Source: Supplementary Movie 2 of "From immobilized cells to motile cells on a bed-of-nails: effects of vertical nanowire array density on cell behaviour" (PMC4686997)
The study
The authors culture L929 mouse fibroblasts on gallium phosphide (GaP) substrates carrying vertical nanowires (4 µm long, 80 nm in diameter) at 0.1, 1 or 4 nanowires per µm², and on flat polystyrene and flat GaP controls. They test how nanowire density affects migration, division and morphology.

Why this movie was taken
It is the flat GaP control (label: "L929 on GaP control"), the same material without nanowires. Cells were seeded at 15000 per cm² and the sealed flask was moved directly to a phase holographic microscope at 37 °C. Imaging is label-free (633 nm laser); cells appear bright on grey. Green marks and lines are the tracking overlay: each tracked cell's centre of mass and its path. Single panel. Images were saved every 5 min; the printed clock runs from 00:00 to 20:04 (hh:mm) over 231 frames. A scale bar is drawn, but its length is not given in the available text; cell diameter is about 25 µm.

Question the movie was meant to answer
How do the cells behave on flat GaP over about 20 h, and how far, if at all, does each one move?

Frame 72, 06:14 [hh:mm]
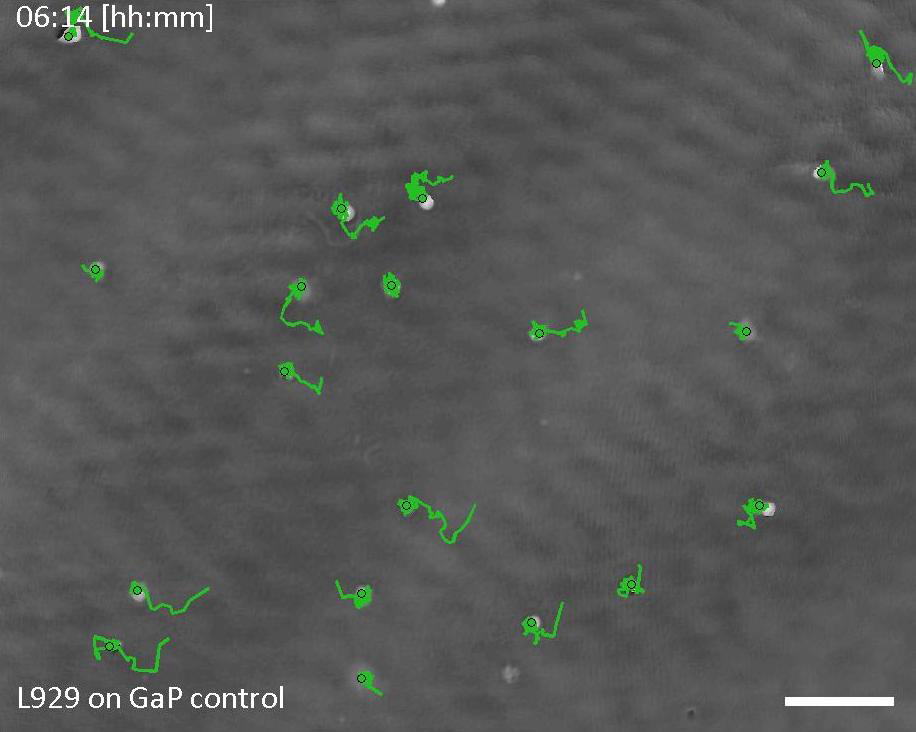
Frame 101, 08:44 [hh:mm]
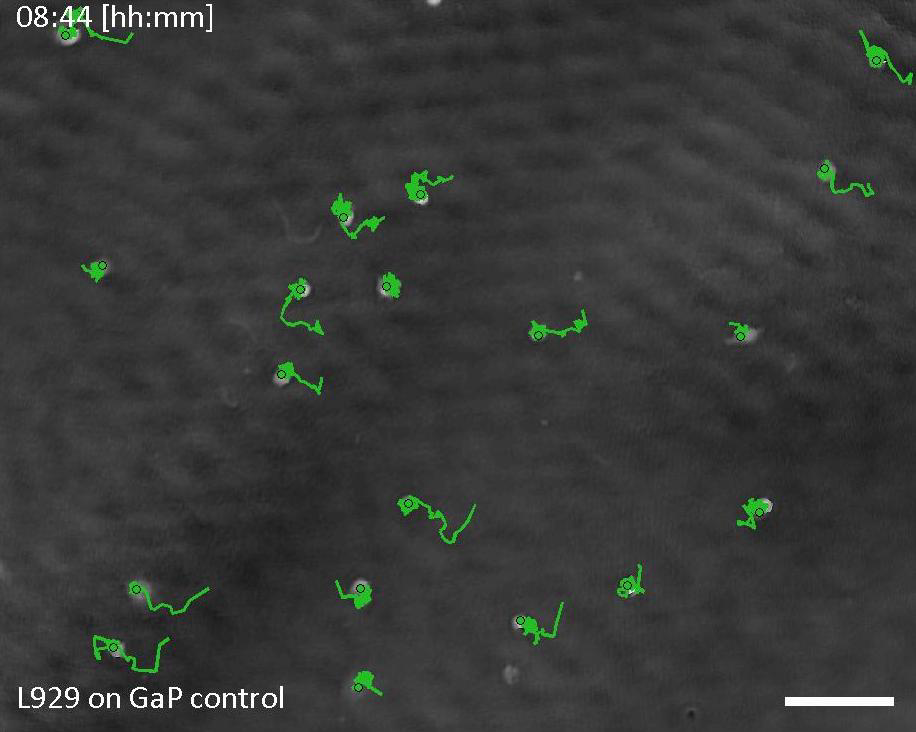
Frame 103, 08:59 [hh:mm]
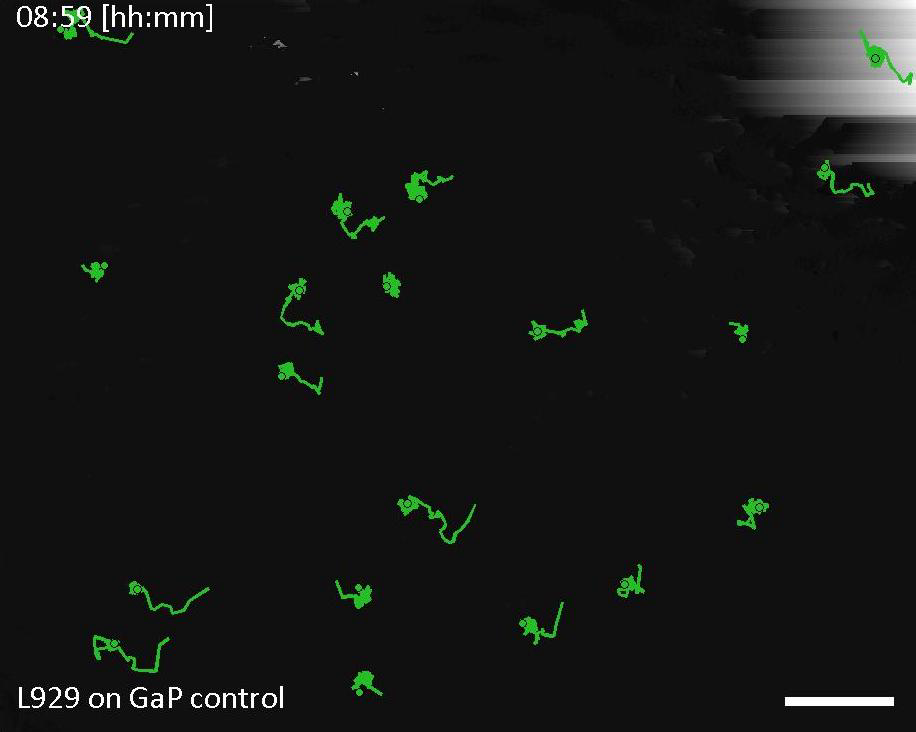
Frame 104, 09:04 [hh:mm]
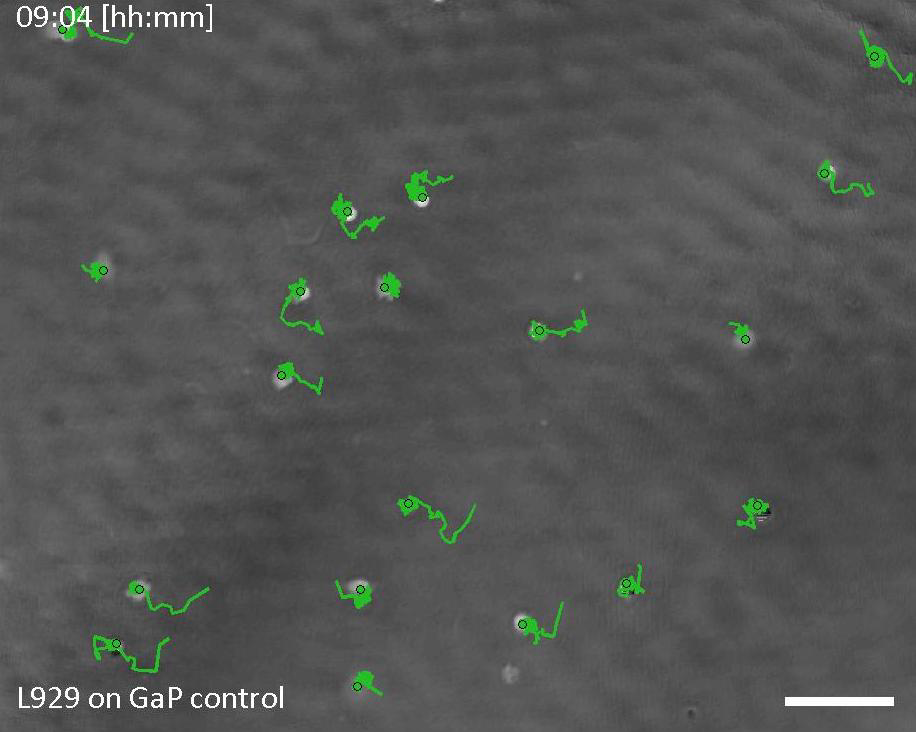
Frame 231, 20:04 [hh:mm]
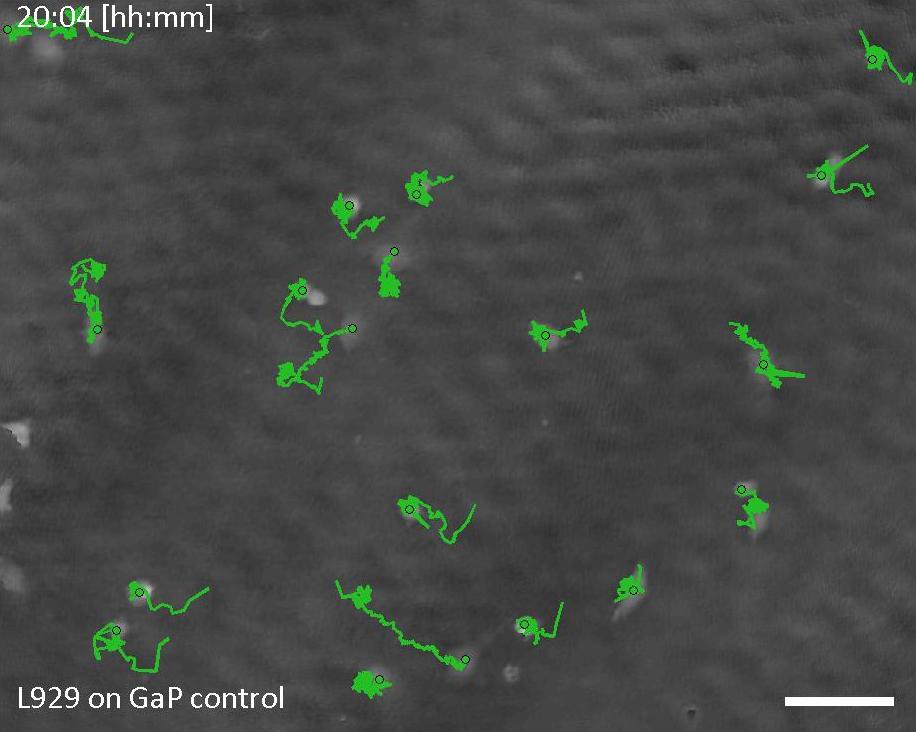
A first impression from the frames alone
Compact, barely travelled cells divide, and some daughters then spread when the mother had not. Seen (notes 6 and 9): three tracked cells that stayed compact near their landing sites each become two lasting adjacent bodies, at 13:09-13:19, about 18:09-18:34 and 18:39-18:49. An untracked edge cell splits at 16:04-16:14 and its daughters turn angular within about an hour. One lower right daughter is elongated by 20:04. Known: many fibroblasts need adhesion and spreading to enter S phase, but established transformed-like lines can be less dependent on it, and cells already past G1 can finish the cycle without it. Inference: division on this surface may be uncoupled from spreading, and mitotic exit may act as a fresh spreading attempt. Daughters spread actively as adhesions rebuild, and the surface by then carries more adsorbed or secreted matrix. The surprise is that a mother compact for about 13 h gives a daughter that elongates. Only three tracked divisions were seen, so chance remains possible.

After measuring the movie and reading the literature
Fibroblasts divide before they have visibly spread
Three of three tracked mouse fibroblasts that divided on flat gallium phosphide had shown no lasting spread shape in the 13 to 18 hours before, which also happens on ordinary plastic in this slow-spreading cell line; whether division itself helps daughters spread cannot be settled from three pairs.

Fibroblasts landing on a surface normally flatten, and many need adhesion to pass G1. The first reader saw compact cells on flat GaP divide, and proposed that division is uncoupled from spreading and that leaving mitosis gives daughters a fresh attempt to spread.

First the limits. No cell-cycle marker exists, the tracking overlay covers most of each mother, and only three tracked pairs are available. The mechanism is untested.

The divisions are real in 3 of 3 tracked cells: one body becomes two lasting bodies at frames 153-154, 210 and 215. None of the three shows a lasting spread outline, though one has a wider footprint at frames 134-144. The fourth, left-edge example fails: it enters the field as a pointed spike and rounds up before splitting.

That division does not wait for visible spreading holds better on polystyrene, where cells are clearer. Three of five followed mothers were round up to division; one kept an aspect ratio of 1.03-1.07 for about 12 h while its area grew by half. The other two had partly flattened. Rounded mothers also divide on 1 nanowire per um2. Nothing here is special to GaP.

Whether division promotes spreading is undecided. Six of sixteen undivided GaP neighbours spread without dividing, at about 9-15.5 h, earlier on the clock than the lower-right daughters, which waited about 6.5 h and changed in the last four frames. Per hour at risk, lasting spreading is 2 events in 19.7 daughter-hours against 6 in 144.3 undivided hours: ratio 2.4, p=0.25. Counting any daughter flattening gives 5 in 17.4 hours, ratio 6.9, p=0.004. That result speaks against my reading. It was scored after the fact, with a laxer rule for daughters and sisters counted separately, and flattening straight after mitosis is the usual return from rounding. On polystyrene 3 of 5 pairs gave a spread daughter, each only after about 4-6 h; two gave none with a clear spread shape.

The ordinary account is that L929 spreads slowly: 8-10 h, still gaining area at 18 h (PMC4229650), and that lines lacking the G1 adhesion block cycle even unattached (PMC3741384). That these mothers were past G1 at seeding is inference. The source paper reports GaP growth close to polystyrene, spread cells at 96 h and division before short moves on sparse wires, but not shape before division on flat GaP.

Verdict: three divisions confirmed; mothers without lasting spread shape likely; left-edge case rejected; uncoupling supported but expected; the fresh spreading attempt undecided and not shown by the strict count.

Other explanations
1. Mitotic exit gives daughters a fresh spreading attempt (about 15%). For: 5 of 6 GaP daughters flatten at least briefly before the end; loose rate ratio 6.9, p=0.004; strict ratio 2.4 but p=0.25. Against: only 2 of 6 daughters, one pair, take a clear spread shape, about 6.5 h after division; one of B's re-rounds; on polystyrene 3 of 5 pairs (P2, P3, P7) yield a spread daughter but only after about 4-6 h, and 2 of 5 pairs (P1 over 8 h, P6 over 13 h) yield none with a clear spread shape. Brief flattening after rounding is also just ordinary return from the mitotic round shape.
2. At least one GaP mother had flattened, hidden by overlay and low contrast (about 35%; can hold together with the best explanation). For: A at 134-144; polystyrene P2 and P3. Against: no protrusion seen in any of 3.
3. Two bodies are neighbours or a wrap artefact (under 3%): no incoming cell, lasting pairs, 3 of 3.
4. Late change is global focus or contrast (about 5%): neighbours remain bright at 227-231.
5. Surface conditioning lets all cells spread later: not tested; the 6 undivided events from 9 to 15.5 h are compatible with it.

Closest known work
Nearest: PMC4229650 (opened): L929 needs 8-10 h to spread, low spreading on every coating, area still rising at 18 h. Same line; differs in surface, and divisions were not followed. Left as new: only single-cell examples of division before visible spreading, not a new principle.
PMC4282547 (opened): same group, L929 on polystyrene, planar GaP and short wires roll up, divide and both daughters spread again; mothers there were spread first.
PMC3741384 (opened): SV40-transformed fibroblasts without the suspension G1 block progress through the cycle unattached; different lines, full suspension.
PMC4160194 (abstract only): holographic imaging of L929 cycle arrest.
PMC4686997 (source, opened).

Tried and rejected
Automatic footprint and peak measure on GaP: obscured by overlay and phase wrap. Polystyrene segmentation failed for P4 and for P7 and P8 early; P7 is visual only. The left-edge cell as a compact mother: rejected. My earlier flat statement that daughters spread no sooner than undivided cells: withdrawn as a rate claim after a check, kept only as clock order for A. Searches for division-triggered spreading found nothing relevant; that is not proof of absence.

